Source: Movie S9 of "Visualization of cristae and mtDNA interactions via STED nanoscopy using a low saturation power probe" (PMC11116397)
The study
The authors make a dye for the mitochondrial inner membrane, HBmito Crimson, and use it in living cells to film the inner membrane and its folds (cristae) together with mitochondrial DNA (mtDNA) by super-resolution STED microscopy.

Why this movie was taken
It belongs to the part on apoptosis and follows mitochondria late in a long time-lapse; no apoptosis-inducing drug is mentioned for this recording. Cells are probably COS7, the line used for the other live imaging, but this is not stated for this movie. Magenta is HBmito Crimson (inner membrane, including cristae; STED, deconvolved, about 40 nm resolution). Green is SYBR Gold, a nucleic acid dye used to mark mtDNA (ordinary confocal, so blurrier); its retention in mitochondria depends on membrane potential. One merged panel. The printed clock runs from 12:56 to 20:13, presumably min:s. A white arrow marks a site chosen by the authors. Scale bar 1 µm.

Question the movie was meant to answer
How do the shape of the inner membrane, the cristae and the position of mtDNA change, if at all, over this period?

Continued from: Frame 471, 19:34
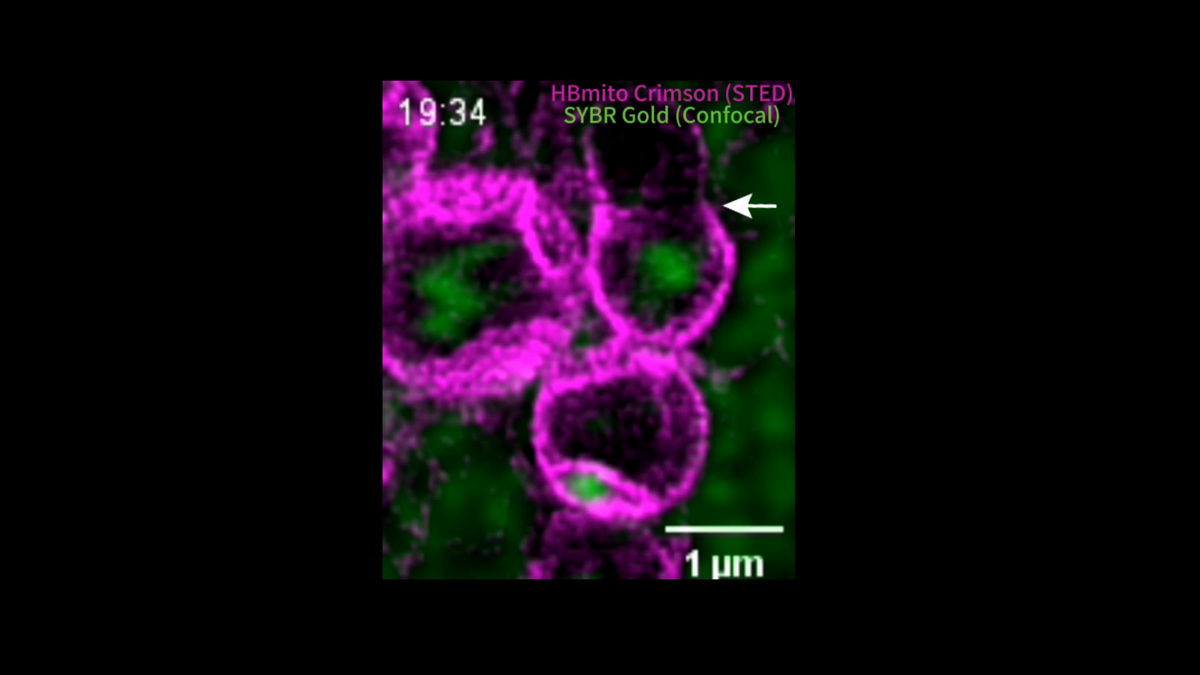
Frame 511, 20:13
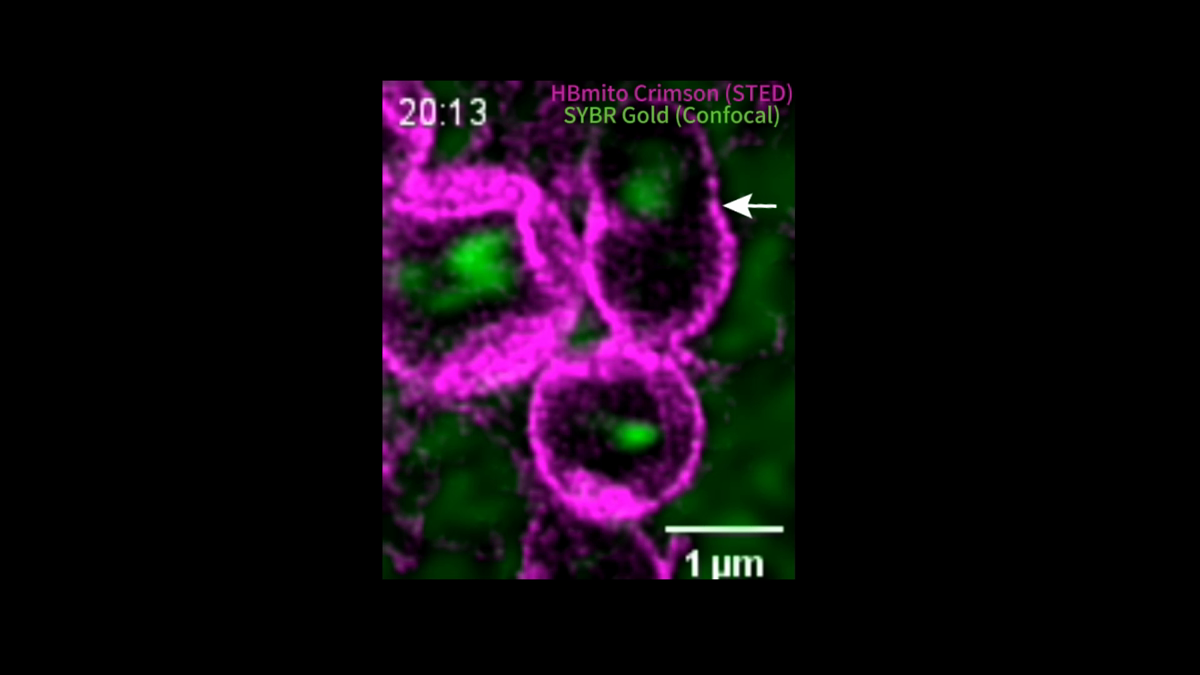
The sphere's mtDNA moves into the herniated bleb, so the two halves now share a matrix. It is elongated low in the sphere at 19:41, leans toward the neck at 19:54, reaches the sphere's upper part by 20:00, straddles the neck as a dim signal at 20:07 and stands as a spot inside the bleb at 20:13, leaving the sphere's half without a distinct spot. It covers roughly 0.6 µm in about half a minute, through a neck no longer crossed by a visible wall or cristae; diffusion or matrix flow could carry it. The waist smooths into one elongated outline. This mtDNA has left the mitochondrion's original body but still lies within inner membrane, so escape into the cytosol is not seen.

The lower mitochondrion's mtDNA probably escapes its corner chamber. Between 19:41 and 19:47 the chamber loses its signal and a small spot appears in the larger compartment; a broad arc follows at 19:54, dims at 20:00, and becomes a compact bright spot by 20:07, when the septum has flattened into a membrane patch on the wall. A septal opening outside this plane would explain it. A second nucleoid moving into focus also could, since faint signals recurred there throughout.

The large mitochondrion's mtDNA keeps splitting and regathering beside its persistent partition.

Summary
The inner membrane encloses the matrix, where mtDNA lies in nucleoids; cristae subdivide this space and can restrict nucleoid movement. By 12:56 these mitochondria were already rounded, probably swollen, with cristae left in patches. At the arrow, a thin-walled bleb without cristae or mtDNA appeared against the sphere at 13:03 and grew from about 0.5 to nearly 1 µm by 18:35. Meanwhile the sphere kept its diameter but lost most of its stacked cristae. Its wall at the contact thinned, then gave way from 18:55; a barbell-shaped compartment formed by about 19:08, and mtDNA passed through the neck at 20:07 into the bleb by 20:13. Inner membrane herniation, the authors' title for this movie, explains this best.

In the large mitochondrion, paired lamellae lost contact with the far wall between about 13:09 and 13:16 and became a hairpin by 14:14. Its upper mtDNA then roamed the cleared pocket, splitting and regathering, while another copy stayed in membrane-rich matrix until lost from view after 16:31. A partition reformed by 18:35, so cristae reshaped rather than simply vanished. In the lower mitochondrion, a septum held the main mtDNA in one corner until about 19:41; by 20:07 the septum had flattened and mtDNA stood in the larger compartment.

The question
The movie largely answers it. Inner membrane shape changes clearly: a bleb appears (13:03), doubles in width (18:35) and opens into the sphere (18:55–19:34). Cristae thin in the sphere as the bleb grows (about three-tenths of its interior at 14:53, about one-tenth by 18:35), change from lamellae to hairpin to partition in the large mitochondrion (12:56, 14:14, 18:35), and flatten in the lower one (20:07). mtDNA moves widely where the matrix is clear, stays put behind membrane, and relocates as barriers change (19:41–20:13). The outer membrane is unlabelled and the early link between sphere and bleb is not visible, so fusion with an empty organelle is not strictly excluded. A single plane cannot separate every rearrangement from rolling or focal drift, and confocal blur limits nucleoid counting. The movie does not establish apoptosis or the cause; mtDNA enters the hernia, but no free release into the cytosol is visible.

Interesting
1. The bleb grows while the sphere's cristae shrink, and growth slows once few remain. Cristae may supply the hernia's membrane, and their loss may also free the mtDNA. Confidence: fairly high for a shared matrix at the end, moderate for herniation and membrane supply, low for mechanism. Test: image outer membrane, inner membrane and a matrix marker together in 3D, with BAX/BAK-deficient and mitofusin-depleted cells to separate herniation from fusion.

2. The large mitochondrion's mtDNA splits into lobes and regathers (16:57, 17:24, 18:35). Loosely linked nucleoids may tumble in a fluid matrix. Confidence: moderate; scan motion and focus contribute. Test: fast 3D super-resolution of labelled TFAM and DNA, with matrix diffusion measurements.

3. Diffuse SYBR Gold signal in the cytosol roughly doubles between the first minute and 15:06–20:13, with large fluctuations, while the bleb stays dark until mtDNA enters. Falling membrane potential could let dye leave mitochondria: in HeLa cells, cells depolarised before labelling show less mitochondrial and more non-mitochondrial dye (PMC6143240). The dark bleb suggests its membrane still separates it from the cytosol. Confidence: low to moderate, since display scaling or focus could contribute. Test: quantify raw intensities alongside a potential reporter such as TMRM, with unilluminated and uncoupler-treated controls.

